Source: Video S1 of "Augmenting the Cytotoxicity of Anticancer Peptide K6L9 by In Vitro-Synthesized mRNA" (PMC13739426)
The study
The authors make mRNAs in vitro that encode the anticancer peptide K6L9 (flanked by serine and alanine), alone or fused to a cell-penetrating peptide called WTAS. They deliver them with Lipofectamine 2000 into cultured 4T1 mouse breast cancer cells and test the effects on the cells.

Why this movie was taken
It is a test of the mRNA design, using the construct WTAS-K6L9(4X)-GFP, which encodes WTAS, four K6L9 repeats and GFP. Green is the GFP channel, reporting the GFP-tagged peptide; grey is the transmitted-light image of the cells. Single panel, IncuCyte S3 live-cell imager, 10x objective. The text describes 2 pmol mRNA per well, added 12 h after seeding, with 48 h of monitoring in total including those 12 h. No clock is printed; the frame interval and whether the first frame is before or after transfection are unsure. A diffuse green cast at the image edges is already present in the first frame. Scale bar 400 µm; field 1.75 x 1.29 mm.

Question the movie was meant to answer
Does GFP signal appear in the cells, when and where, and what happens to the signal and the cells over time?

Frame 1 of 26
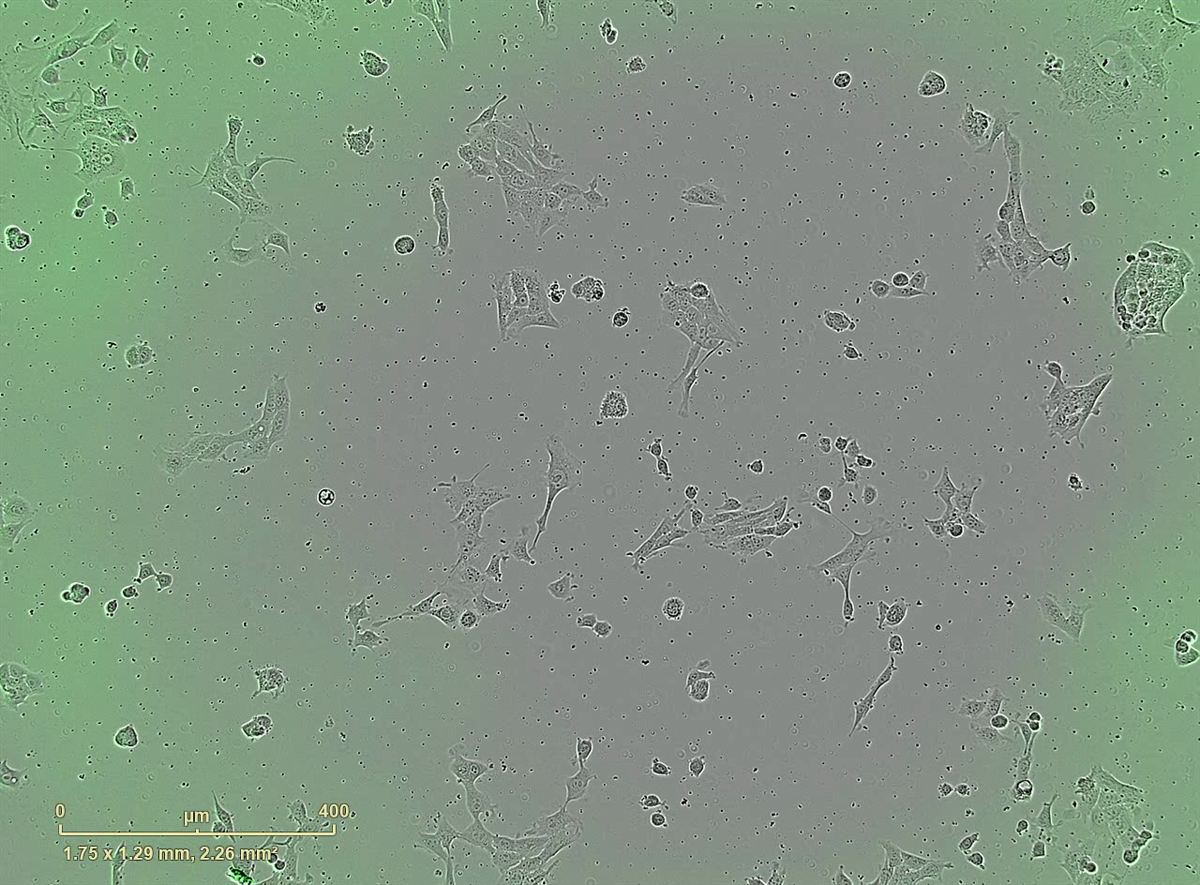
4T1 mouse mammary carcinoma cells are growing here as a sparse, attached culture, the target for an mRNA that would make them produce a toxic peptide. Lipofectamine complexes are normally endocytosed, and a small share of the mRNA escapes endosomes into the cytosol, where ribosomes can translate it within hours without nuclear entry. This mRNA encodes WTAS, four K6L9 repeats and GFP in one chain. K6L9 is a lysine/leucine amphipathic peptide, and peptides of this kind bind and disrupt anionic membranes. GFP therefore reports translation and folding of the fusion, and its later loss could mean mRNA decay, protein turnover or leakage from dying cells.

Most cells have spread and gathered into small epithelial islands, some with long protrusions, leaving much of the substrate free for migration and division. Others are round, singly or in clumps: some may be poorly attached or mitotic, while granular, blebbed ones are probably dying. Scattered small particles are probably debris, possibly with lipid complexes.

No island shows GFP above background; the diffuse edge signal also covers cell-free areas, so it is not expression. One compact bright object at the lower margin could be an expressing cell or autofluorescent debris. The culture thus looks pre-expression, whether or not mRNA has been added.

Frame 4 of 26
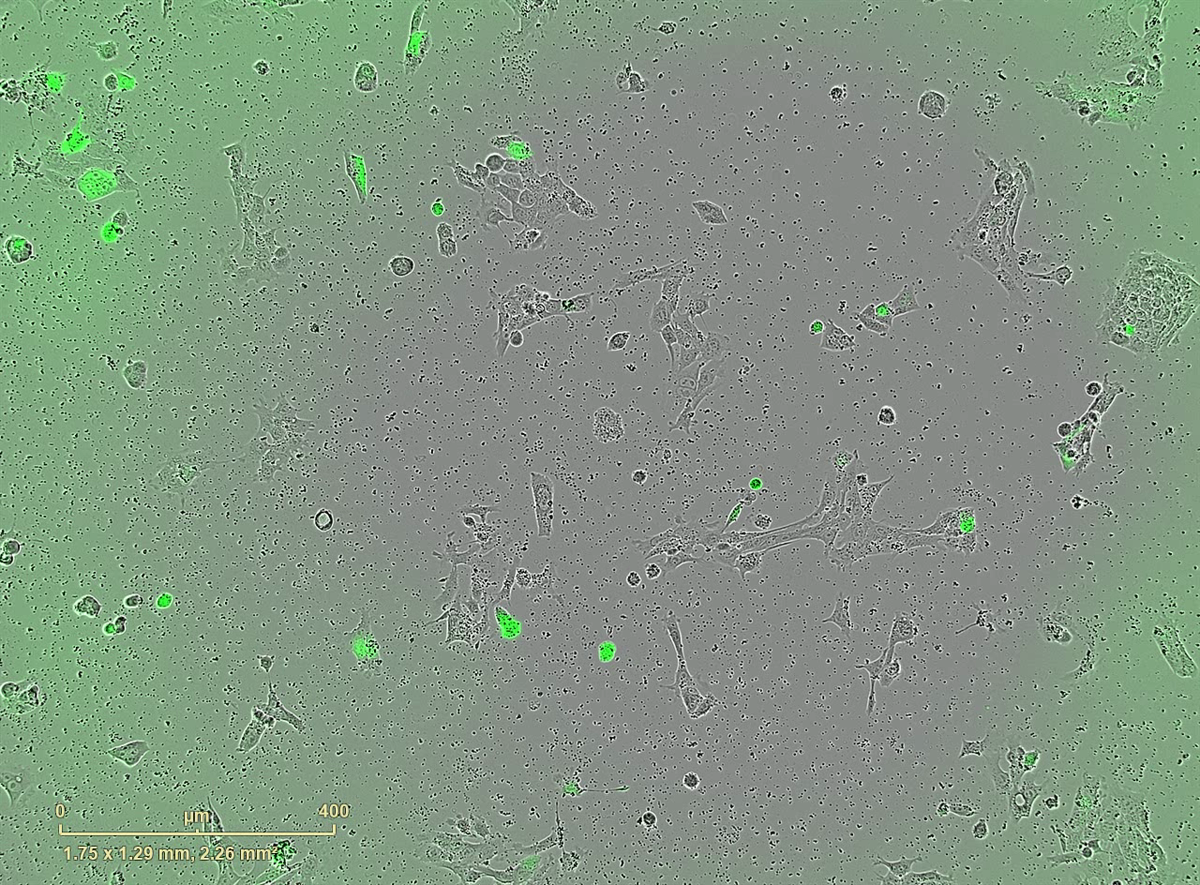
A subset of the 4T1 cells has begun translating the WTAS-K6L9(4X)-GFP mRNA. No clear cellular GFP appears in frame 2, roughly ten cells are positive by frame 3, and about two dozen are now. The large flat cell in the upper-left island goes from faint to bright, so its fusion protein is being made faster than it is lost. Positive cells sit beside dark neighbours, probably because cells differ in how much mRNA escapes their endosomes.

Fine particles multiply across the substrate and cells before GFP rises, more than doubling between frames 1 and 2. They are probably settling lipid-mRNA complexes, though debris may contribute, and they suggest that transfection happened near the movie's start. The object at the lower margin was bright before this wave, so it is more likely debris.

GFP fills both spread and rounded cells and stays within them, so there is no sign yet of gross membrane rupture. Rounding alone cannot be blamed on the peptide, since dark cells are round too, and the islands are still rearranging.

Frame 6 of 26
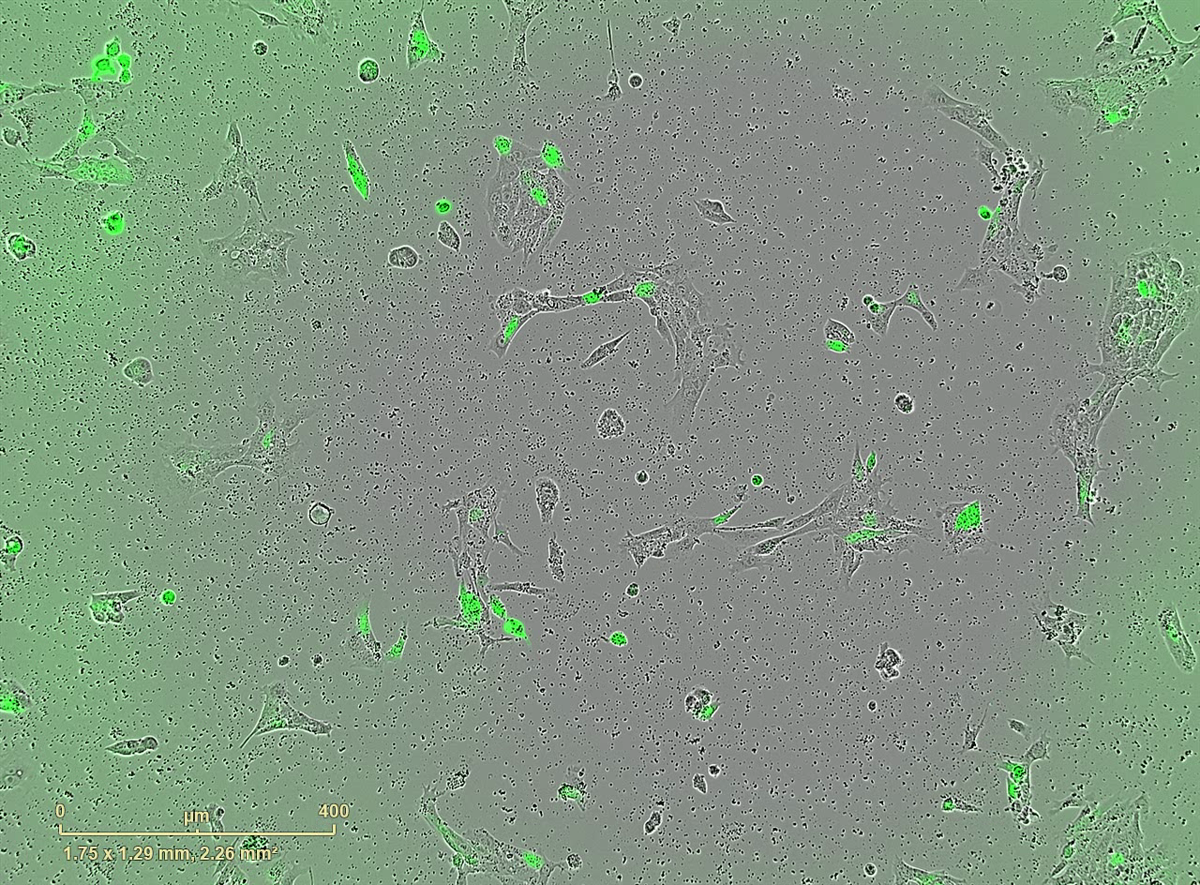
Translation of the fusion mRNA is spreading to more 4T1 cells, with positives rising from about two dozen to fifty or more. Many newcomers lie inside islands that were almost entirely dark: the two small central islands link into one strand by frame 5, and cells along it then brighten one after another. Near the right edge, a compact dark island and the strand below it also fuse by frame 6, and each partner carries a few new expressers into the joint sheet. This staggered onset probably reflects complexes being taken up and escaping endosomes at different times. Positive daughters may add to the count; the bright cell atop the upper-central island is followed by two rounded bright cells, but division itself was not captured. WTAS could in principle carry the fusion between cells, yet new positives are scattered rather than graded around bright cells, which favours their own translation.

Many expressing cells remain spread, elongated and joined to moving islands, so this much fusion protein is not rapidly lethal. Some are round, notably an upper-left cluster, but so are dark cells, and no general GFP loss is evident.

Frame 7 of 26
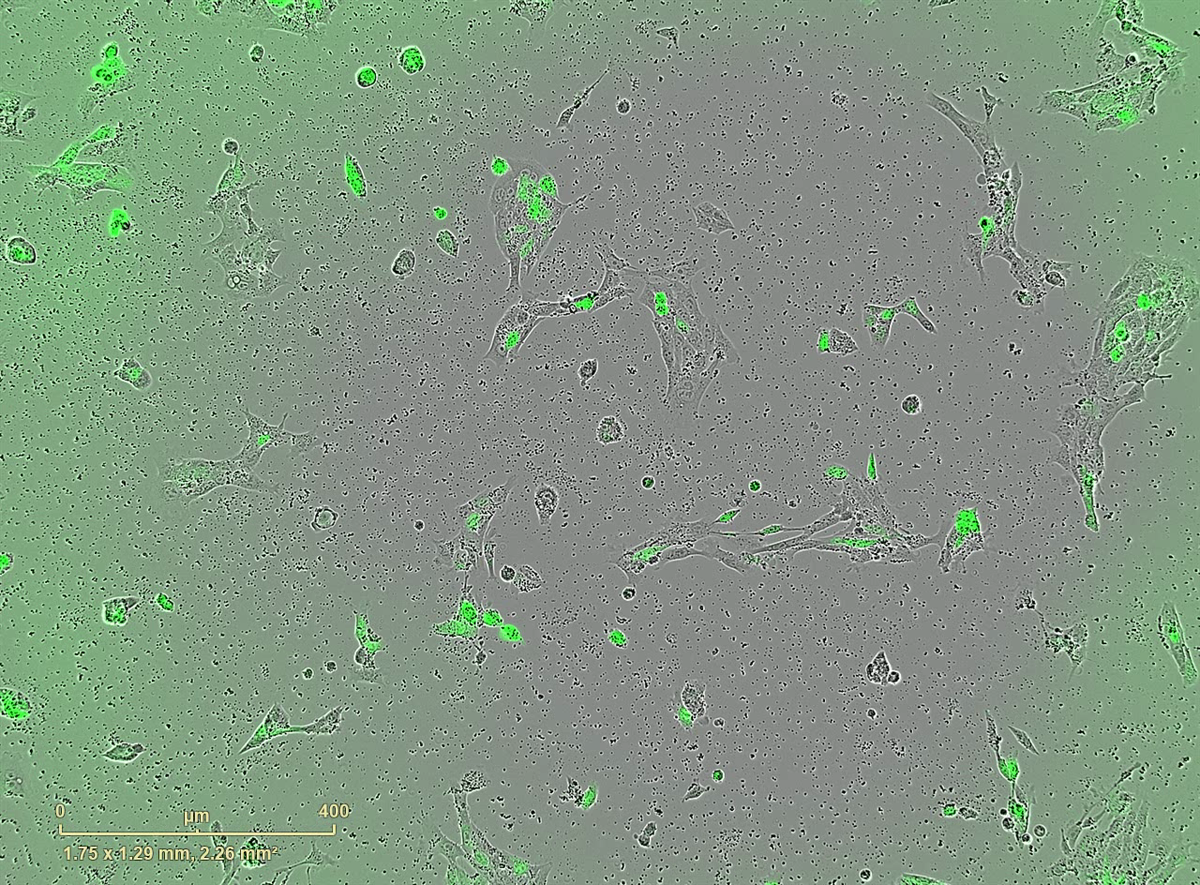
Translation of the fusion is now filling in within 4T1 islands that had only isolated expressers. The upper-central island goes from one strong internal cell to several, and the once-dark left end of the lower strand gains a bright cell. Because late starters still appear beside earlier ones, mRNA is probably still reaching the cytosol, or slowly accumulating GFP is only now crossing detection. In many flat cells GFP is strongest at the centre, where the cell is thickest; nuclear enrichment is possible but unresolved here.

Expressing cells still move and adhere. The bridge between the two central islands thins or parts, and its bright junction cell appears to stay with the right-hand island, now as two adjoining bright bodies, perhaps daughters. One of the two rounded bright cells atop the upper-central island now lies against or within it, so rounding need not mean death. Conversely, a spread bright cell near the top edge appears to have rounded, through either mitosis or early damage. Widespread GFP loss is still absent.

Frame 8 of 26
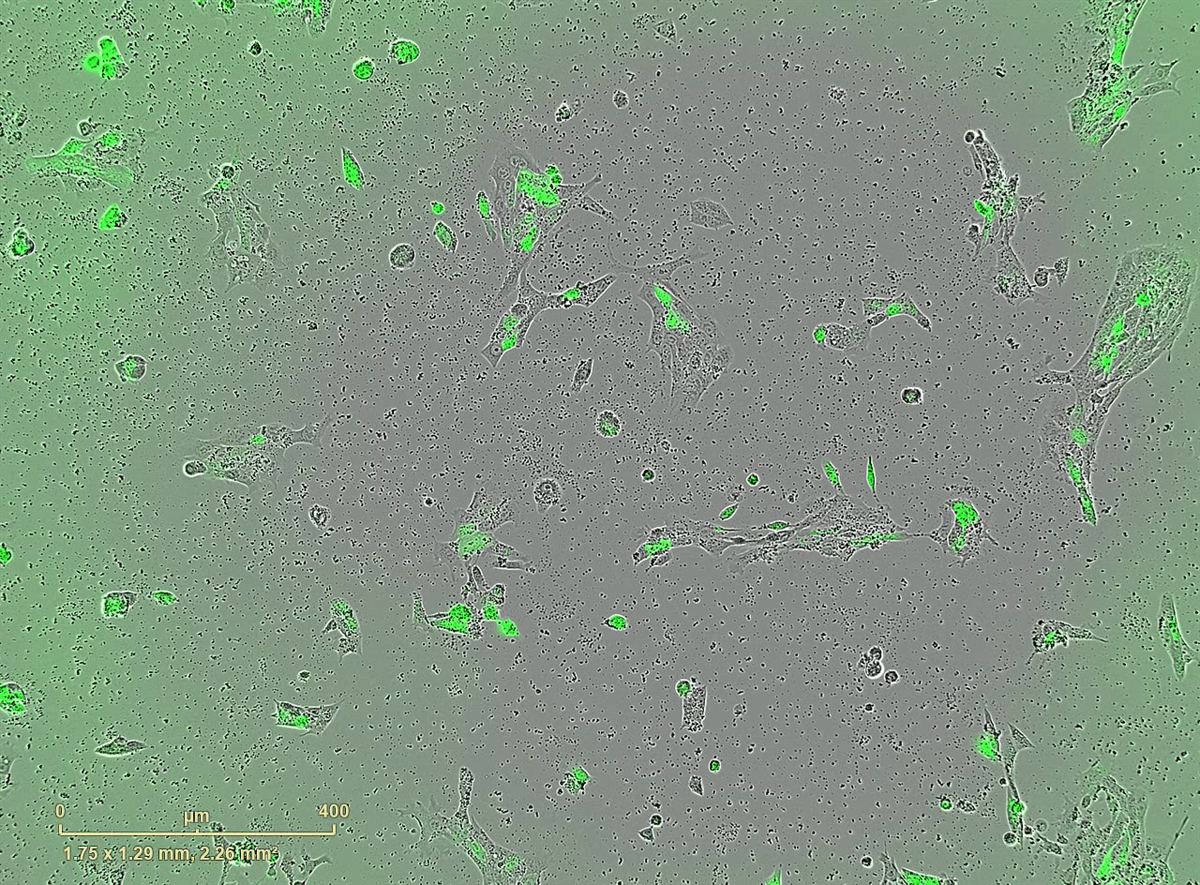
Translation of the fusion continues, now more by 4T1 cells that already express it brightening than by many new ones appearing. In the island left of centre, just above a cluster of bright cells, a faint patch becomes a broad, bright cell body. The left arm of the parted bridge now shows two clear expressers side by side instead of one, so synthesis probably still outpaces loss in these cells.

Expressers also keep adhesion and a working cytoskeleton. Beside the upper-central island, the rounded bright cell is replaced by a spindle-shaped one, probably the same cell re-spreading. The two bright bodies in the right-hand island lengthen and flatten, as daughters might after division. The bridge has now clearly separated, and each side keeps bright, attached cells, so this looks like migration rather than lysis.

A granular round cell near the centre gains some GFP without spreading. It may be stressed or dying, but its granularity preceded this rise, so peptide toxicity cannot be inferred.

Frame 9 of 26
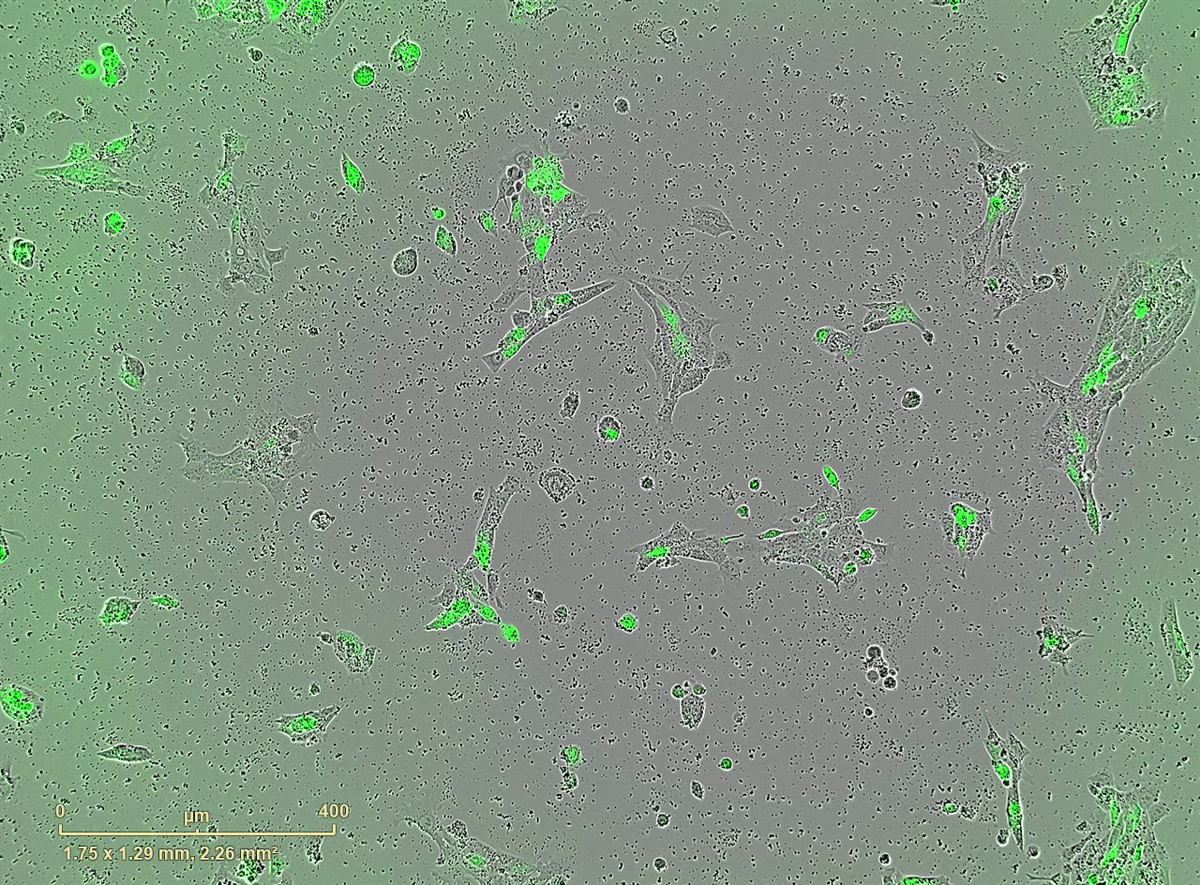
The GFP-positive 4T1 population has largely stopped growing over this interval, while expressing cells keep remodelling their shape and contacts. The lower strand separates: its thin middle gives way, leaving a compact left group and a broader right one, with a slender GFP-positive remnant between them. Actomyosin contraction and opposing migration probably pulled this weak link apart, since both sides stay attached and keep their expressers.

At the right end of that strand, elongated GFP-bearing cells are replaced by two rounded bright bodies. They could be mitotic cells, new daughters or early peptide damage; retained GFP argues only against gross membrane rupture.

In the right-hand central island, the paired expressers stretch further and look dimmer. Thinning of the cells could explain this, so it need not mean mRNA decay or protein loss. Dark cells also round up along the upper-central island's edge, while a granular dark cell near the centre becomes more angular, probably re-spreading. Shape change therefore still does not track GFP expression.

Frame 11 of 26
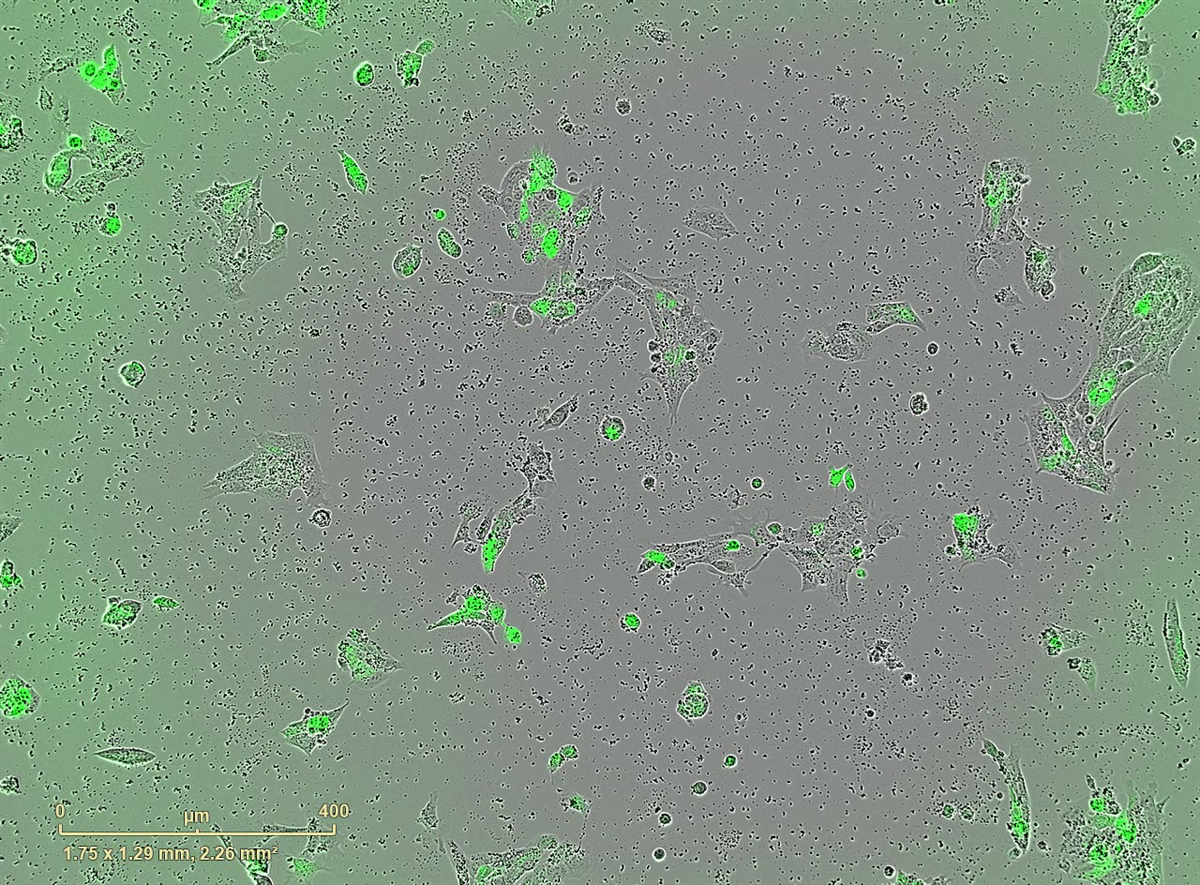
Fusion protein is now falling in some 4T1 cells while others hold it, so the population is moving from net accumulation toward a patchy balance of synthesis and loss. Right of the central islands, a compact bright cell flattens, dims and is almost dark by the end, yet stays attached. That suggests thinning plus protein turnover as mRNA decays, rather than lysis, though slow leakage is possible. The right-hand central island also stays dim while broadening, and small round bodies gather along its margin; these may be rounded or dying cells.

Adhesion and motility persist. The two central islands touch again through thin protrusions and the parted lower strand relinks, so those separations were reversible. The granular dark cell near the centre spreads and joins a GFP-positive strand, confirming its recovery.

A clump of dark round cells in the lower right collapses into granular fragments, probably death. As it showed no GFP, lipid toxicity, poor attachment or undetected peptide could be responsible.

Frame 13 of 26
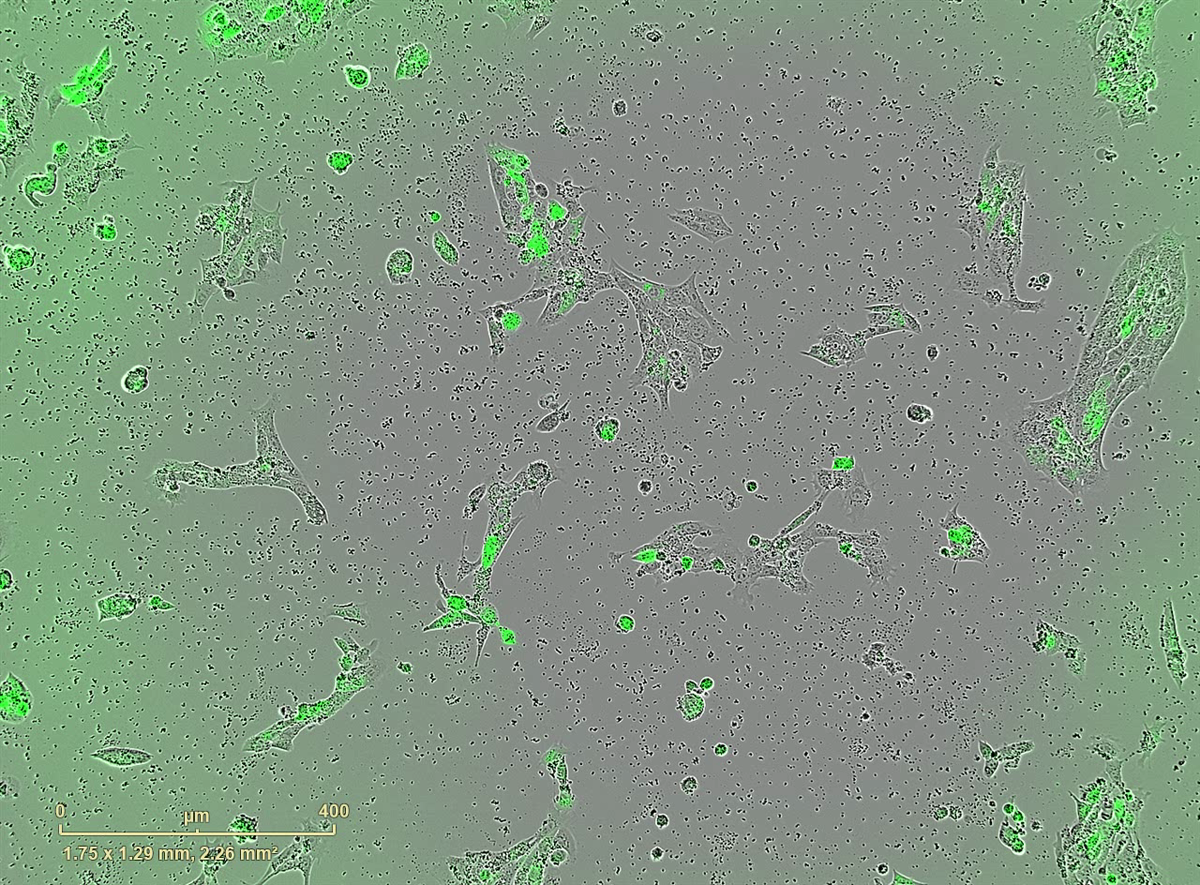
The GFP-positive 4T1 cells are mostly holding their fusion protein while the culture joins into larger epithelial strands, so motility and cell-cell adhesion still work at this expression level. Two lower-left groups reach each other and become one long strand. The bright strand left of centre bridges to the cluster below it, probably through protrusions that stabilise junctions on contact. A largely dark, fan-shaped island draws out into thin arms, so dark and expressing cells remodel alike.

Some expressers round up instead. A bright cell shifts onto the left arm of the upper-central island and becomes spherical, and the long spindle near the lower-right island shortens into a knot of round, bright bodies. Mitosis could explain the first; the second looks more like retraction or early damage, though GFP is retained.

The right-hand central island stays dim but spreads well. Most round bodies on its left margin have gone, while others lie at its lower edge, so they do not show progressive death.

